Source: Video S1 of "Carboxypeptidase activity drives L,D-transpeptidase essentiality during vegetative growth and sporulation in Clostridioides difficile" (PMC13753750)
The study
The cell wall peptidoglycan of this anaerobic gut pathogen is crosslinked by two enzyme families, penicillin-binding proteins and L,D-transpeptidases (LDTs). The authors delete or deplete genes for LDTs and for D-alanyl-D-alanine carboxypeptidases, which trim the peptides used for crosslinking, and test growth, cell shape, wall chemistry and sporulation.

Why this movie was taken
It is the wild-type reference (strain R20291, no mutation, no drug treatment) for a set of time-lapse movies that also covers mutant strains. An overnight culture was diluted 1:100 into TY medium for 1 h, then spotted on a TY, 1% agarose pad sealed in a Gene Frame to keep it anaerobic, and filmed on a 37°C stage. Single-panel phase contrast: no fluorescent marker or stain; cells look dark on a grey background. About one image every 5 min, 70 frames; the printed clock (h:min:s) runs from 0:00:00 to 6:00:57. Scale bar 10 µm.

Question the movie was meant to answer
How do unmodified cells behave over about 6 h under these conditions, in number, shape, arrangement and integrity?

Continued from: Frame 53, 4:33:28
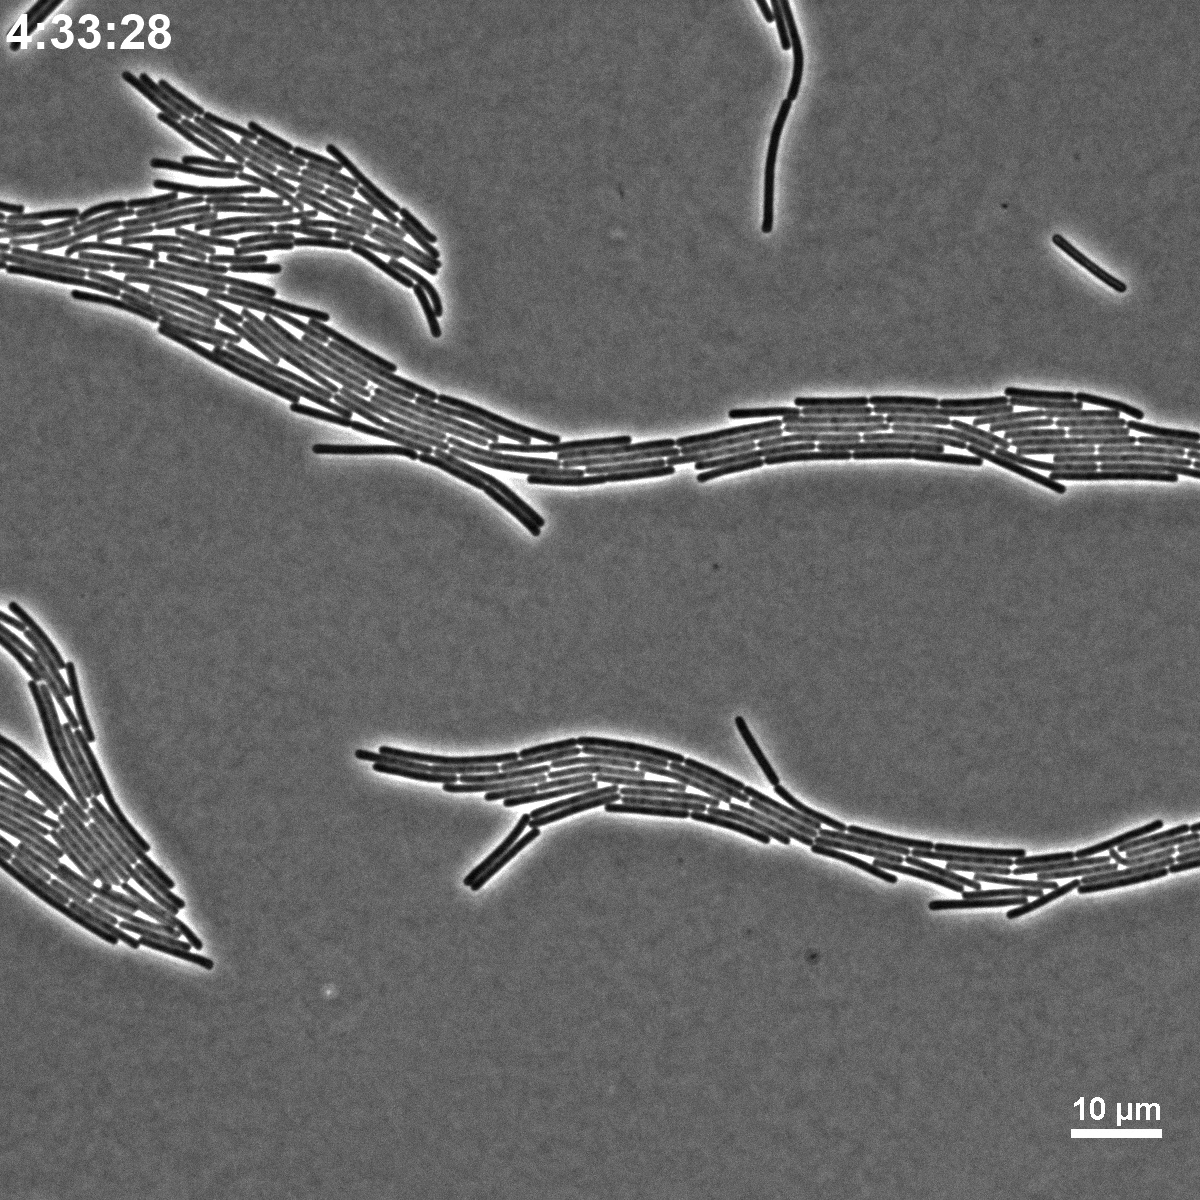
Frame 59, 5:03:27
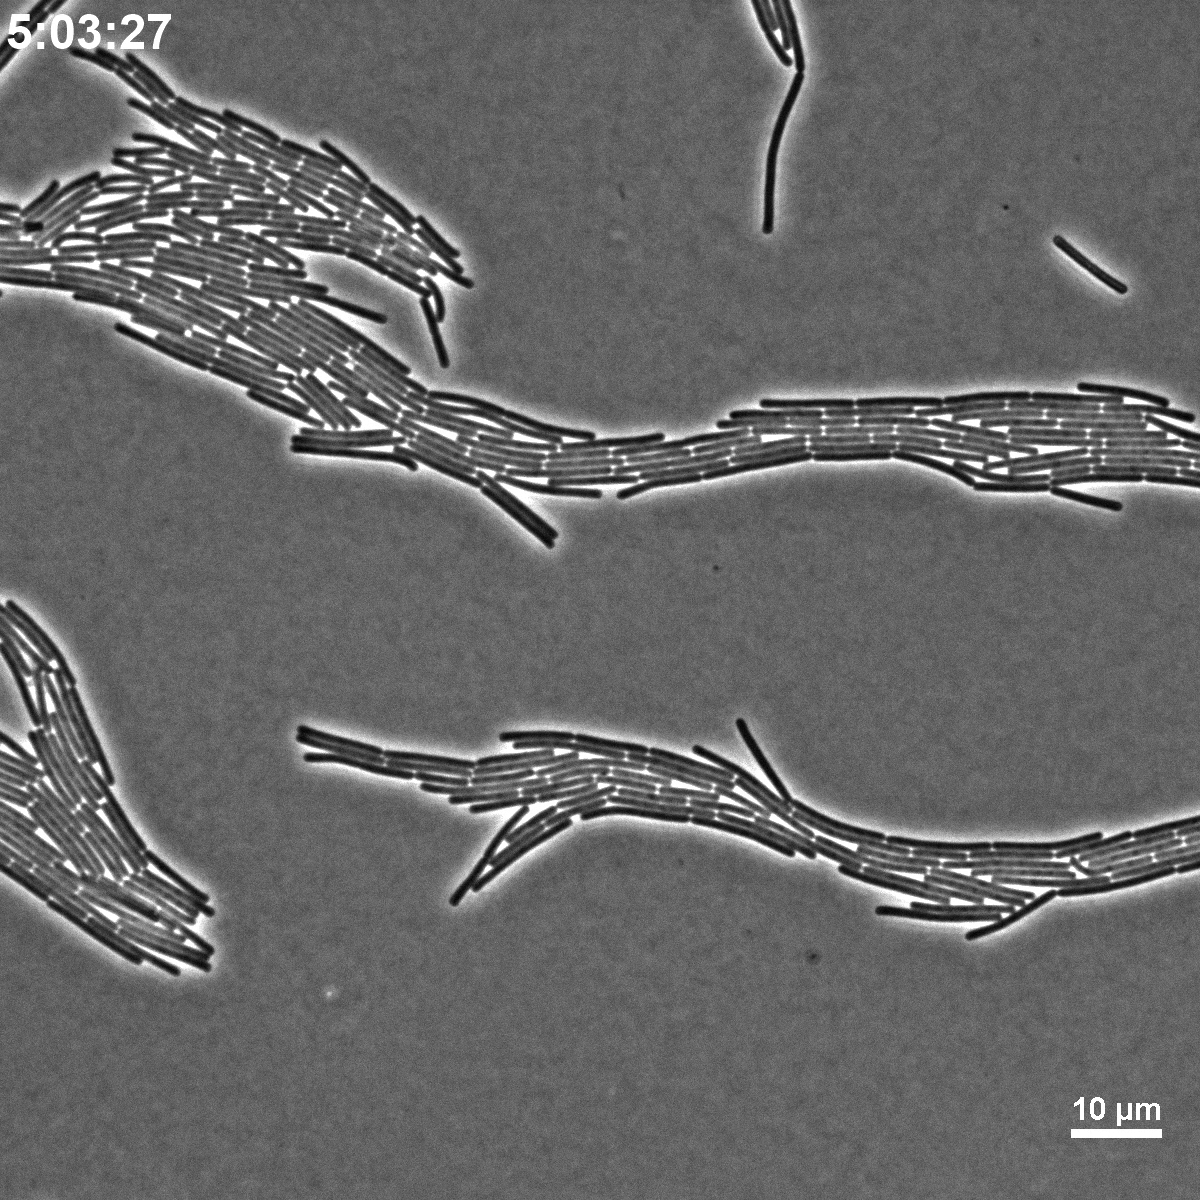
The crowded upper mass is now rearranging from inside, because cells there keep lengthening and splitting with little room to advance. The cleft fills further with short cells. On the opposite flank, freed cells rotate from about 4:53 until a small stack lies steeply across its neighbours, and another cell swings down beside the protruding rod. This fits compression turning cut chains sideways. At the field border another stack turns crosswise by about 4:58, its poles meeting a short, dark stretch that is probably the pair's slow daughter, still fixed in place as an obstacle.

Some cells are probably starting to ride over others. Along the outer flank a dark pole lies across its neighbours from about 4:53, and near the compact pack's tip a few cells look paler and blurred, as tilted or overlapping cells would, though damage cannot be excluded.

The slowdown persists outside the crowd. In 30 minutes the upright lineage's end cell goes from about 14.5 to 18 µm and the lower bundle's side cell from about 8.5 to 10 µm, doubling in roughly 80–110 minutes. That bundle's tip advances about 7 µm, half its previous rate, and the splayed pair opens. Depletion or waste therefore remains plausible.

The isolated cell is nearly unchanged, and no bulging or clear lysis appears.

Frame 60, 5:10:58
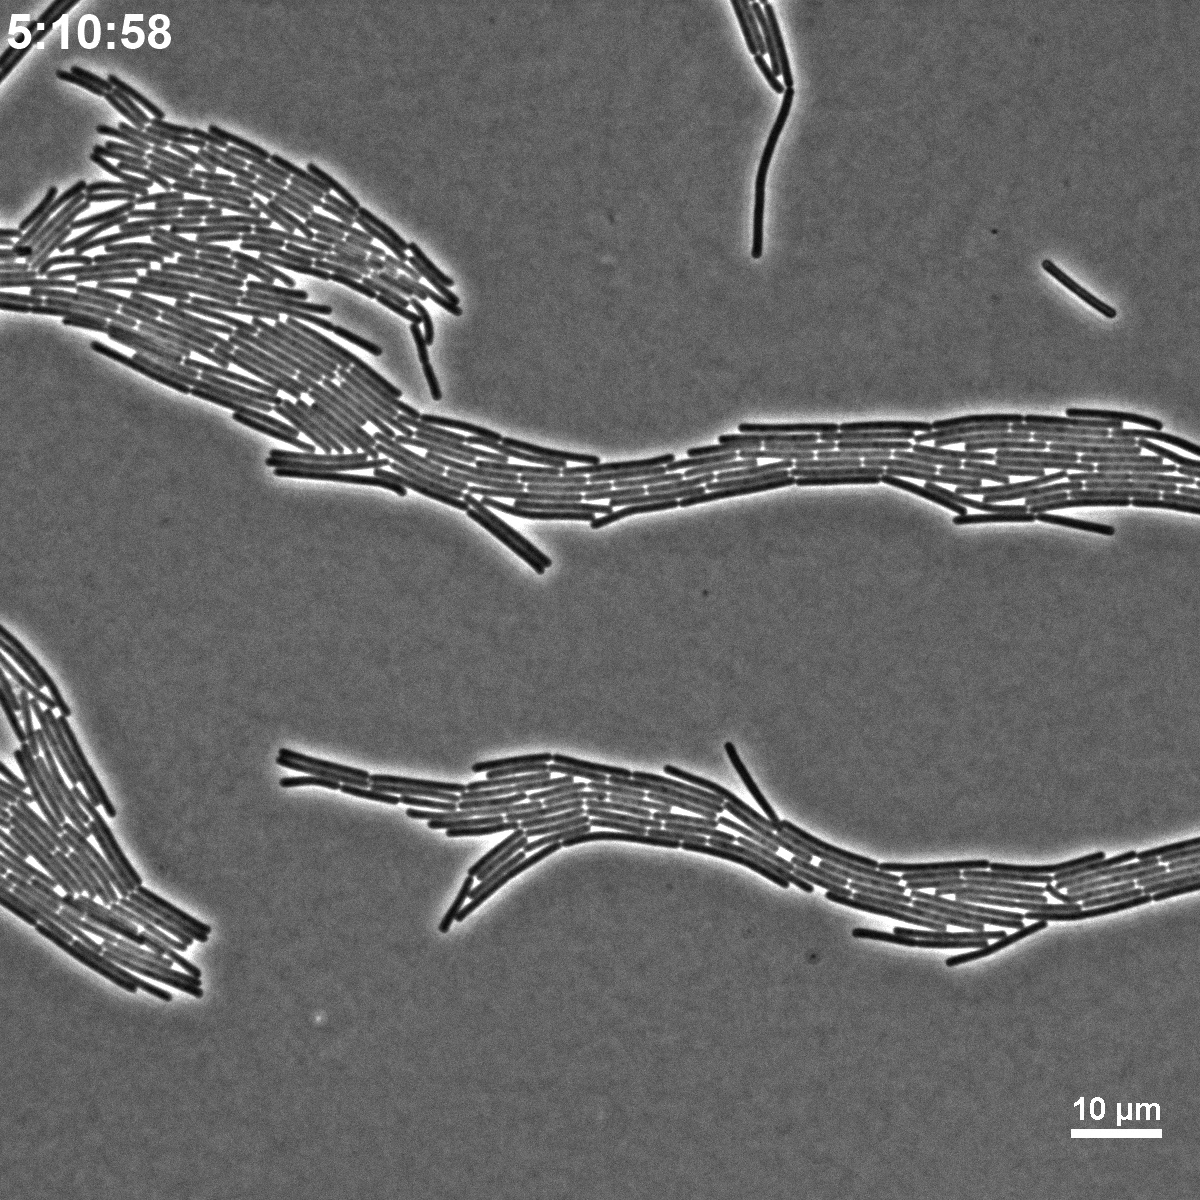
The crowded upper mass is packing its freed cells into order, not just pushing them aside. The few short cells that had turned across their neighbours are now part of a block of roughly eight rods, side by side with poles nearly in register, and most wedge-shaped spaces around them have closed. Stiff rods pressed together as they lengthen would probably align this way, with no active movement. Along the bundle's outer flank, two facing poles about 2 µm apart have met and begun to overlap, which is more than one slow-growing cell could cover alone, so cells behind them probably contribute.

At the lower bundle's waist, two bright, cell-wide squares open between poles. These are probably spaces left as separated sisters shift, although loss of a short cell cannot be excluded.

Growth stays slow. The upright lineage's end cell gains about 6% (doubling in roughly 80–90 minutes), its tip fixed while its base backs away; the lower side cell shows no measurable gain. The isolated cell moves only with the whole field's drift. No clear lysis appears.

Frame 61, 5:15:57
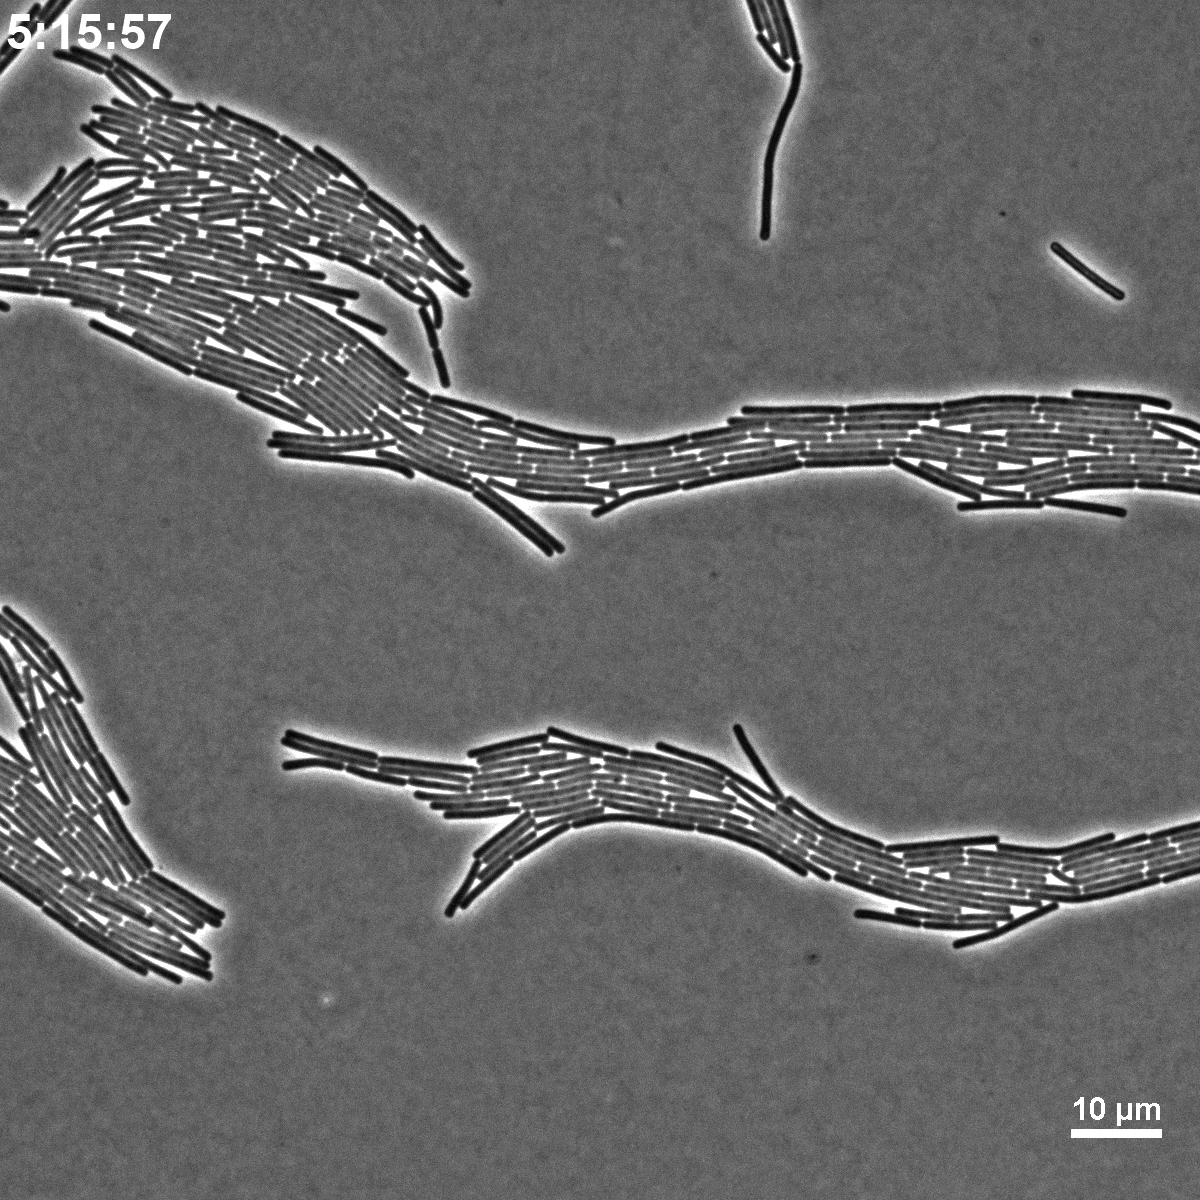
Wall growth is now mostly filling the crowd's leftover spaces. The two cell-wide squares at the lower bundle's waist have shrunk to narrow gaps, and similar openings in the upper mass's aligned block have nearly closed. Poles meeting again with no ghost or debris between them support gaps between shifted sisters and make loss of a short cell less likely.

Once space runs out, cells slide or move outward. In the cleft beside the compact pack, one pole advances about 2 µm, too much for one slow-growing cell, so cells behind probably push it. On the upper bundle's flank, overlap between the recently met poles increases by almost 1 µm as one is forced outward. Past the lower waist, an outer cell's pole lifts off the strand, probably at an already split septum.

Growth stays slow: the upright lineage's end cell gains about 4% (doubling in roughly 85 minutes, with large error), while the lower bundle's tip advances under 1 µm. The isolated cell is unchanged, and no lysis is visible.

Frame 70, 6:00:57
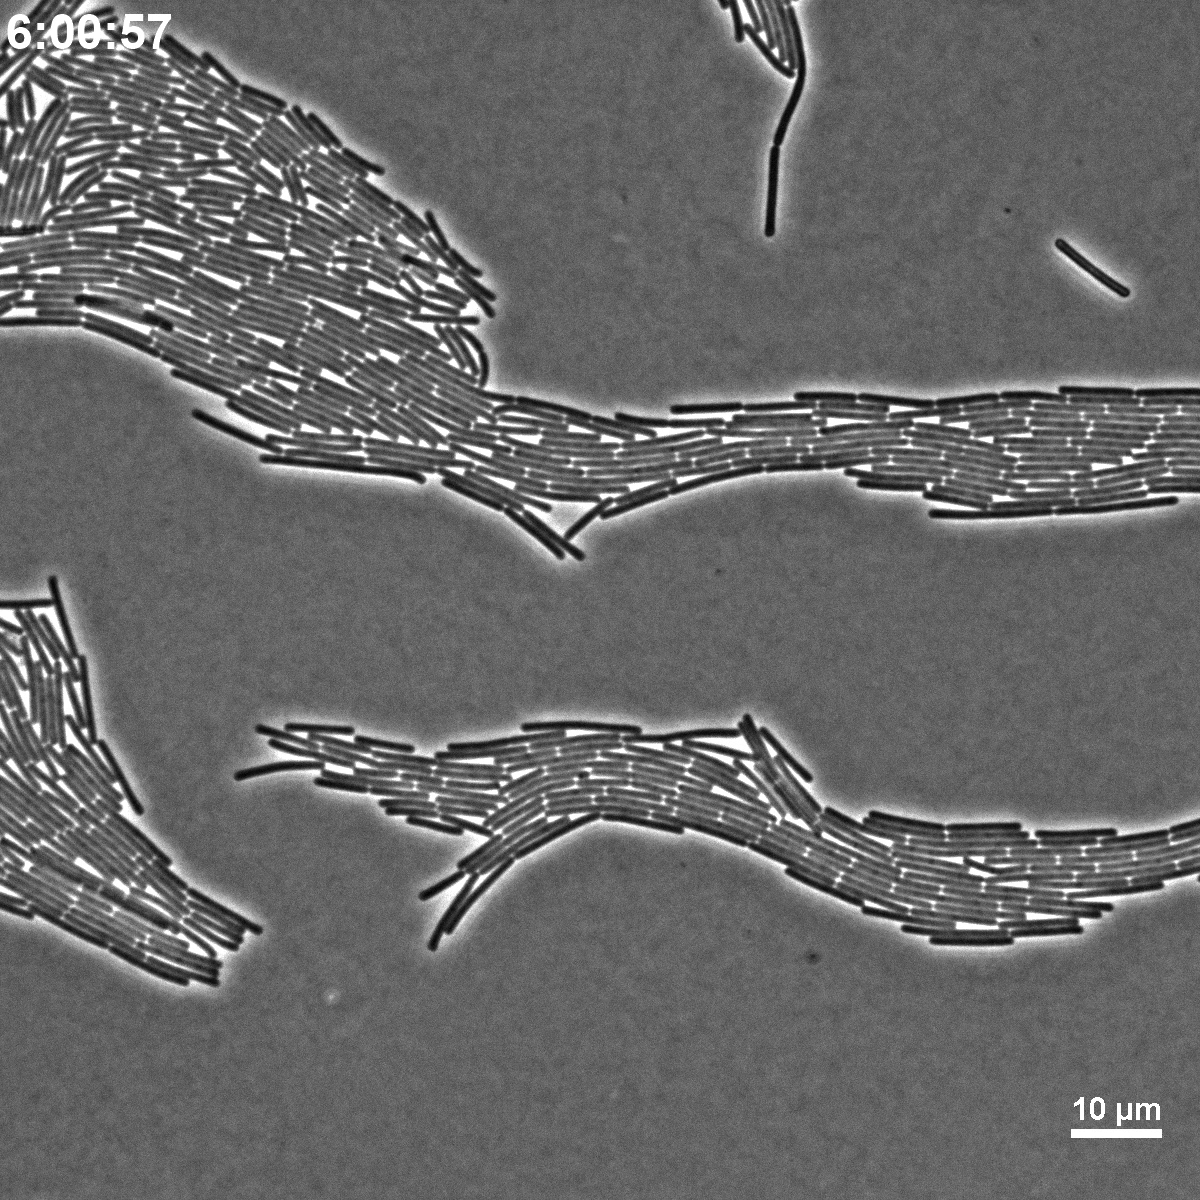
The cells are still dividing as growth slows, and the crowded upper mass has nearly filled its cleft. The compact pack's dangling chain is bent against the pack by about 5:35, then squeezed into a curved stack. On the opposite flank, a short cell pivots at a cut junction until it touches the bent pair. Elsewhere, several rods turn crosswise, as expected when compressed chains have split septa. Dark stretches across neighbours, first seen near 4:53, are now more distinct in the upper mass and also appear where the lower bundle's side cell is squeezed among its sisters. Such cells are probably climbing into a second layer, supporting tilt rather than damage.

The uncrowded upright lineage's end cell gained a mid-length gap from about 5:20, leaving a daughter of about 10 µm. The lower bundle's tip advances only 3–5 µm in 45 minutes, so slowing continues, though its cause is unresolved.

After six hours, wild-type cells keep an even rod shape and mostly form ordered bundles, with no clear lysis or bright spores. The isolated cell has lengthened only about 6%, from 9.3 to 9.9 µm, and has turned slightly paler while remaining phase-dark; it is not growing like the others, and a slow loss of density is possible.

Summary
C. difficile grows by cutting and crosslinking new peptidoglycan along its sidewall, then building septa and splitting them to free daughters. Eight intact rods or pairs began unequally: some elongated within 10 min, two lagged, the pair's visible daughter crept from about 4.0 to 4.8 µm in 2.5 h, and one isolated cell gained only about 6% in six hours. Early growers doubled in about 45–60 min at first, then 35–45 min. Visible separation trailed elongation, so by 1:57 the curved rod was a chain about 112 µm long. From about 2:11 its junctions parted one after another. Because growth continued behind each cut, freed ends slid along their sisters and chains became bundles. Two lineages first touched near 2:59 and merged broadly from about 3:56; by 4:33 strands were buckling into the cleft between them, and by 5:11 some short cells had aligned into blocks. At the field border, the longest rod's bundle was joined by a strand from outside and packed into a wedge. Doubling times lengthened to about 50–65 min around 4:00 and 80–110 min by 5:00, even in an uncrowded lineage, so depletion or waste is plausible. Cells were still dividing late in the movie, some probably overlapping in a second layer from about 4:53.

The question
Wild-type cells multiply from eight rods or pairs to several hundred in view, keep even-width, straight or gently curved rods, separate late but successfully, and form mostly aligned bundles. No clear lysis, bulging or bright spore appears; lysed cells would probably show, because grey ghosts are obvious in the companion movie of the LDT-depletion strain. The movie answers clearly for shape and arrangement: compare 0:00:00, 1:56:44, 3:21:10 and 6:00:57. It answers only partly for number, because lineages leave or enter the field and thin septa are missed, and for integrity, because phase contrast cannot test viability and overlap hides cells late on. It is one field of few founders. It sets a reference for mutants, but cannot show what LDTs, penicillin-binding proteins or carboxypeptidases each contribute.

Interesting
1. The isolated cell lengthened only from about 9.3 to 9.9 µm in six hours near dividing lineages, and became slightly paler while staying phase-dark. It could be dormant, damaged or dying. The near absence of growth is almost certain, its cause unknown. Viability dyes, fluorescent D-amino acids to report wall synthesis, and longer filming would help.

2. Growth and separation varied between and within founders. At 1:56:44 the compact pack had units of about 8 µm, while the curved chain had 25–33 µm segments. In two rods the parts on either side of one notch grew unequally; in the upright rod the longer part gained about 60% in 30 min and the shorter about 15%. Joined sisters may leave lag separately, and septation or septal hydrolysis may vary too. I am fairly sure of the differences, less of their cause. Membrane dye would reveal hidden septa across many lineages, with nutrient supply controlled.

3. Several junctions parted at bends, so bending stress may help hydrolases split septa. This is tentative: straight junctions part too, and a cut may permit the bend. Curved versus straight microchannels, with labelled septa and hydrolase mutants, could test it.

